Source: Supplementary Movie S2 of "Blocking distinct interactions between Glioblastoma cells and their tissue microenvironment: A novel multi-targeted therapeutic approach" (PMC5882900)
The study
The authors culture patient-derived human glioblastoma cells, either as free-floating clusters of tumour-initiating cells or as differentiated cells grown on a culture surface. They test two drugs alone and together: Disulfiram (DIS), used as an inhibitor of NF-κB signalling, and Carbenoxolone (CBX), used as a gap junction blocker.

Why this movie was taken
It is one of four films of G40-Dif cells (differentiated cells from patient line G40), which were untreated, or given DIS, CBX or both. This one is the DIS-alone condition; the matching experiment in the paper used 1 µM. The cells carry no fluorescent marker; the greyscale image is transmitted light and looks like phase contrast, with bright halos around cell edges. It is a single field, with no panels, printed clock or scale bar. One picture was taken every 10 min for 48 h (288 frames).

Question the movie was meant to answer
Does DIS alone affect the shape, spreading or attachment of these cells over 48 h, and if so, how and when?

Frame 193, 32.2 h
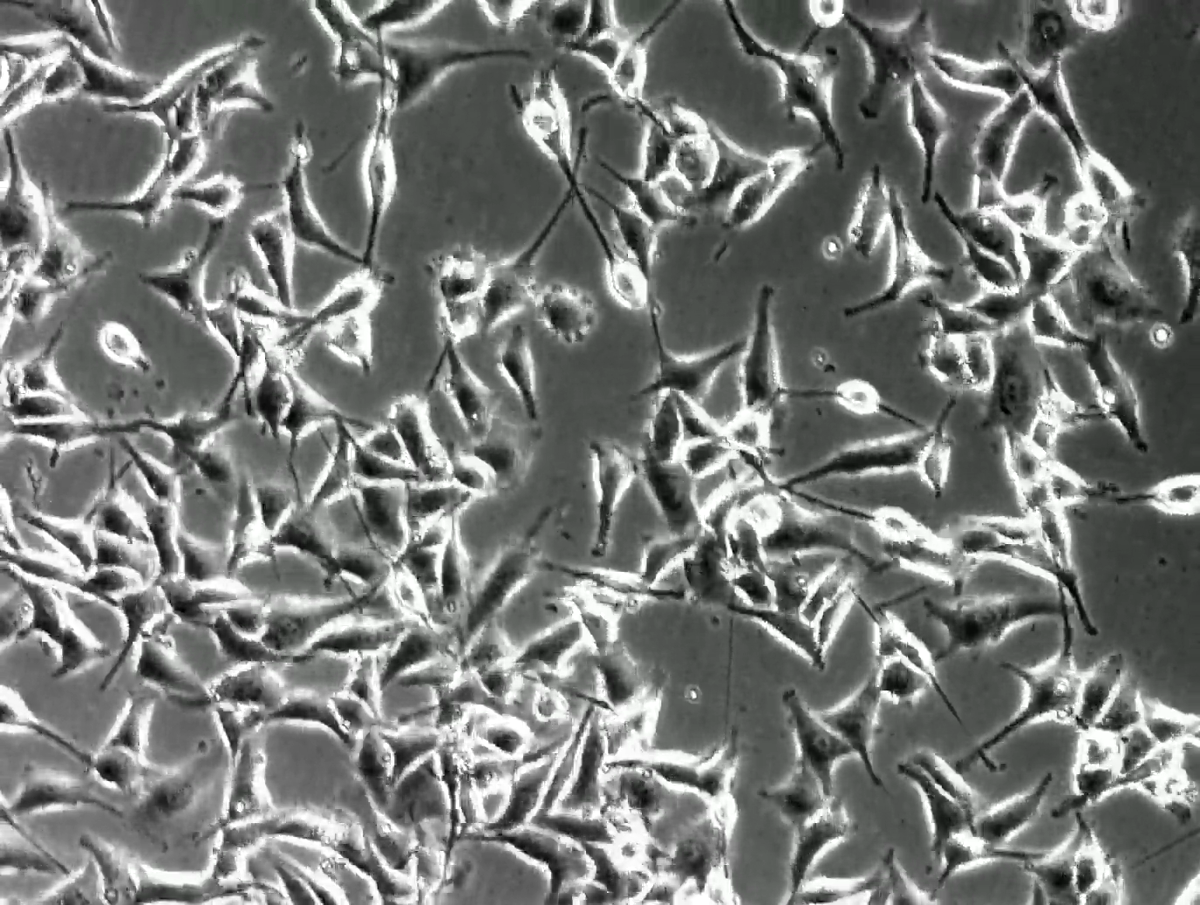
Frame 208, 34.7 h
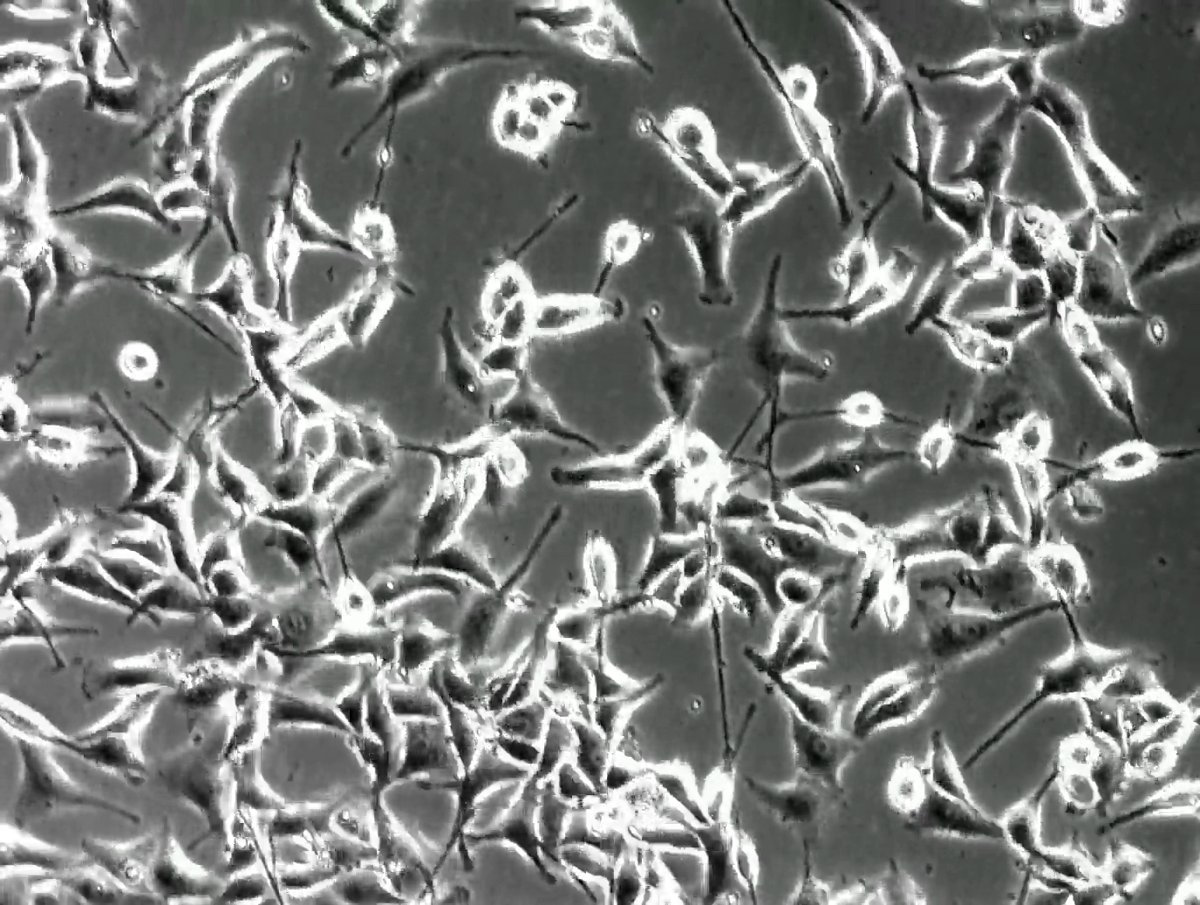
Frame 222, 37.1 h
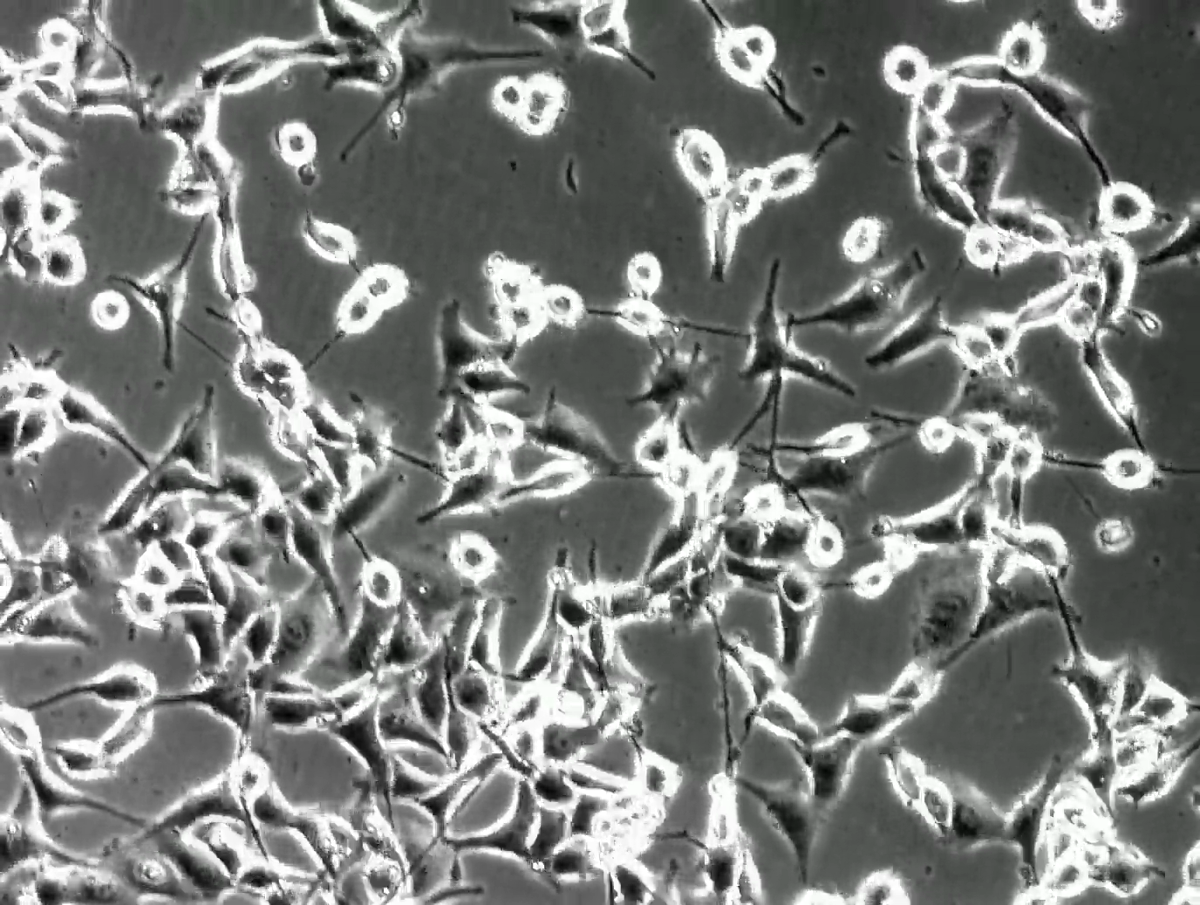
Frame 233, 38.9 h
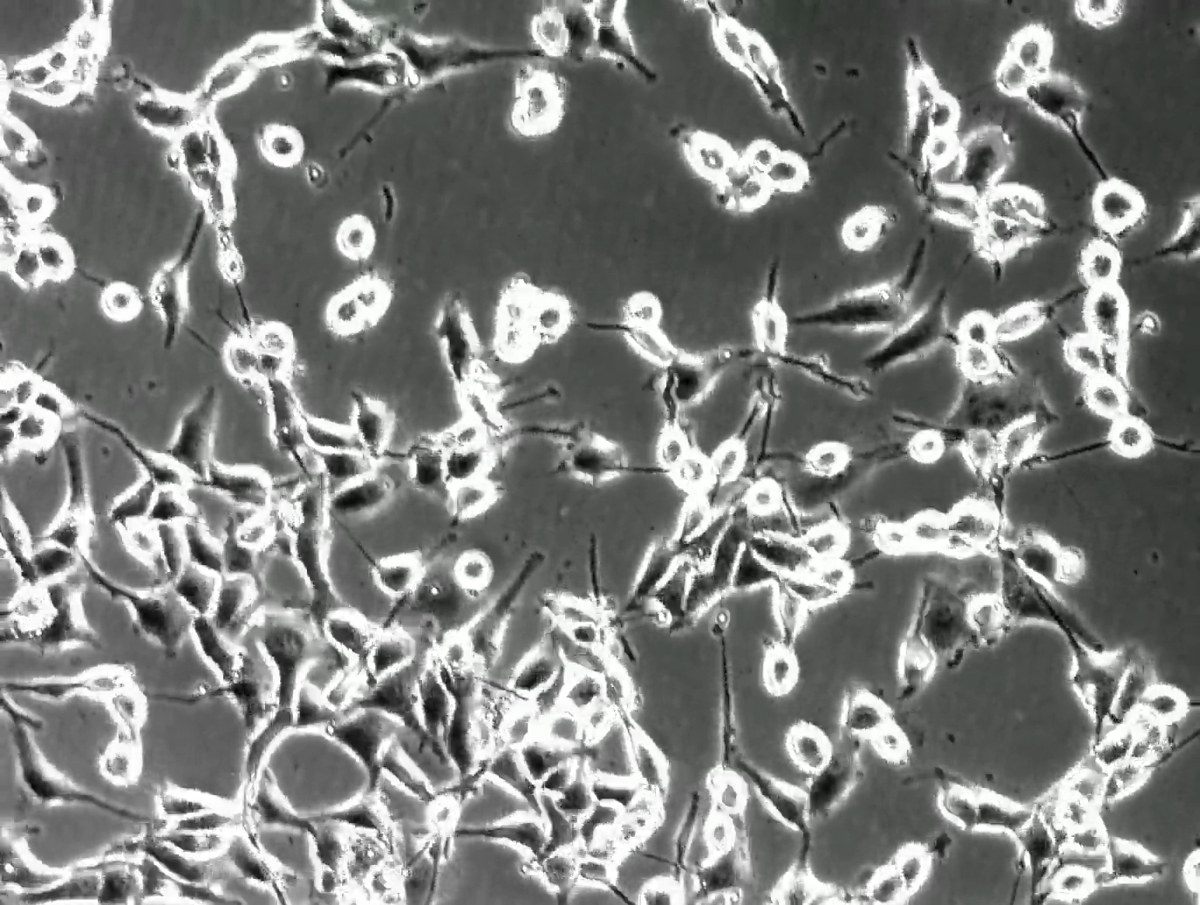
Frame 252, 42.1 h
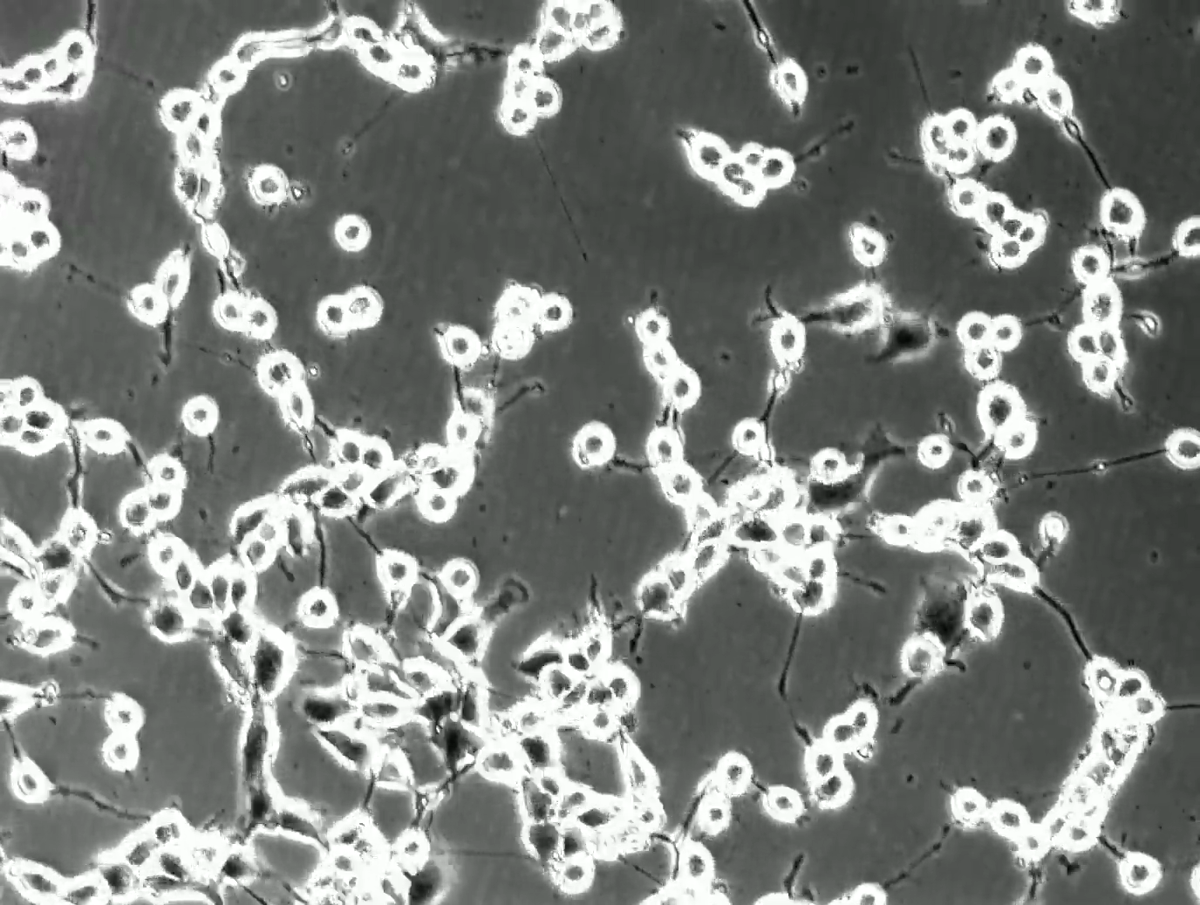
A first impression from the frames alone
Rounding follows local cell density: sparse regions let go first, the dense layer last. Seen: spheres and beaded cords dominate the upper half by about 37 h, while the lower-left layer is still mostly spread and gives way only from about 39.5 h. Established: cell density can lower the drug dose per cell, and gap junctions can share glutathione and other metabolites. Inference: neighbours may buffer the toxic effect. The companion result recorded in the notes, that cells given DIS plus CBX are mostly round within about 6-9 h, would fit loss of such buffering, although additive toxicity of CBX with DIS is equally possible. The swelling order is apparently different, so protection from retraction need not mean protection from death.

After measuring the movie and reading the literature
Drug-treated cells round up top first, bottom last
In one film of disulfiram-treated tumour cells, those at the top of the picture ball up a few hours before those at the lower left, but the lower side is also the crowded and the brighter side, so whether crowding delays the change cannot be told.

The cause of the order cannot be settled: there is one film per treatment, no field orientation, and no measure of coupling between cells. A test of whether the two rounding films share the same spatial map was not significant.

What is seen is this. Disulfiram leaves these glioblastoma cells spread and moving for more than a day; most then pull in and become spheres between about 34 and 44 h. The first reader saw sparse upper regions go first and the dense lower-left layer last. At coarse scale that is right. A classifier trained on spread and round frames scores about half or more of the top row as round at 37 h, but under a fifth of the two lower-left tiles. On a 6x8 grid, 6 of 8 bottom-row tiles but 1 of 8 top-row tiles are later than the film's median. Movement stops in the same order, only one to two hours apart.

The link to density is weaker. Only 15 of 24 denser tiles are late. Density and height in the frame rise together. Allowing for position, the correlation falls from 0.5-0.7 to 0.1-0.2, or to 0.2-0.55 with contrast normalised. Within single rows the sign is mixed, and fine-scale movement shows no link. A packed clump at the left edge rounds while scattered cells elsewhere are still spread.

Vehicle and carbenoxolone alone never round en masse. With both drugs, cells round by about 3-4 h and the bottom row is again late (7 of 8 tiles, against 1 of 8 at the top), although density there has no vertical gradient. This favours a position effect over the field. It has its own weakness: in that film background brightness explains the order as well as height does, so part may be optical. The film is also sparser and faster, and one analysis leaves a small positive density effect in it, so it does not exclude density either.

Gap-junction buffering is untested. Fast rounding under both drugs fits it, but fits additive toxicity equally, and carbenoxolone is nonspecific.

The paper gives detachment at about 40 h and one whole-field percentage, with nothing between 32 and 48 h; Figs 5, S6 and S8 hold no spatial analysis. It does suggest a shift to cell-cell adhesion. Density-dependent drug action is long known for other drugs. What remains new is modest: a real order in one film, with a confounded cause. Replicate fields with density gradients in different directions would decide it.

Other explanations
1. Local density itself delays rounding (less drug per cell, or crowding holding cells in place), about 35%. For: raw rho 0.5-0.7 and partials that stay positive, 0.11-0.19 raw contrast, 0.23-0.55 normalised. Even in DIS+CBX the normalised 6x8 partial is 0.30, so absence of a density effect there is not established. Against: 15 of 24 dense tiles late; mixed sign within rows; fine-scale arrest shows no link. That DIS+CBX film is sparser (coverage 0.29-0.51 against 0.47-0.71, 3x4) and faster, so it is a weak negative.
2. Gap-junction sharing of protective metabolites, about 5%. For: DIS+CBX reaches a half-round score at about 3.5 h. Against: additive toxicity predicts the same; density partials are not lower at fine scale with CBX (0.30 against 0.23 without); CBX is described by the authors as relatively nonspecific. No coupling imaged.
3. Purely visual or measurement effect, about 10%. Isolated spheres are conspicuous and packed areas hard to score. For: arrest times differ by only 1-2 h. Against: spread dark cells are plainly visible at lower left in frame 237.
4. Reverse causation: regions look sparse at 37 h partly because cells contracted. Applies to density judged at 37 h, not the 25-28 h density used here.

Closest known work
Nearest opened: PMC2001630 (passages). Inoculum effect in leukaemia-lymphoma lines: several drugs lose effect at high density, partly through inactivation by cells; cisplatin does not. Left as new: only a within-field order of DIS rounding in one film, with density and position confounded.
PMC5882900 (opened): same films, onset about 40 h; no density or position analysis.
PMC5723946 (opened, passages): lack or blockage of Cx43 channels increases H2O2 necrosis in astrocytes; no DIS, no glioblastoma, no local-density timing.
PMC4318799 (opened, passages): DIS toxicity in breast cells depends on dose, time and metals; seeding fixed for confluence, so no density test.
PMC4578671, PMC5027600 (titles and openings only): spatial inference method from time-lapse; delayed DDC-Cu toxicity.
Checks returned no paper on DIS rounding time against local density; the search covers titles and abstracts of open papers only.

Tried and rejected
Ring-template detector: good at frame 268, false hits among spread cells, used only for final counts. Saturated-area fraction: weak (4x5 rho 0.26, p=0.27). Dark spread-body area: failed, values pinned at the window's end. Classifier on controls: 0.08-0.11 (vehicle) and 0.19-0.22 (CBX) scored round, so DIS+CBX was trained on its own frames. Cross-film map agreement was first taken as support; it failed the shift/flip test and also fades at threshold 0.65 (0.16, 0.38, 0.15), so it is withdrawn. In DIS+CBX, coarse movement arrest comes earlier in denser tiles (rho -0.72, n=12), but not at 6x8 (-0.15). Single cells were not tracked through rounding.

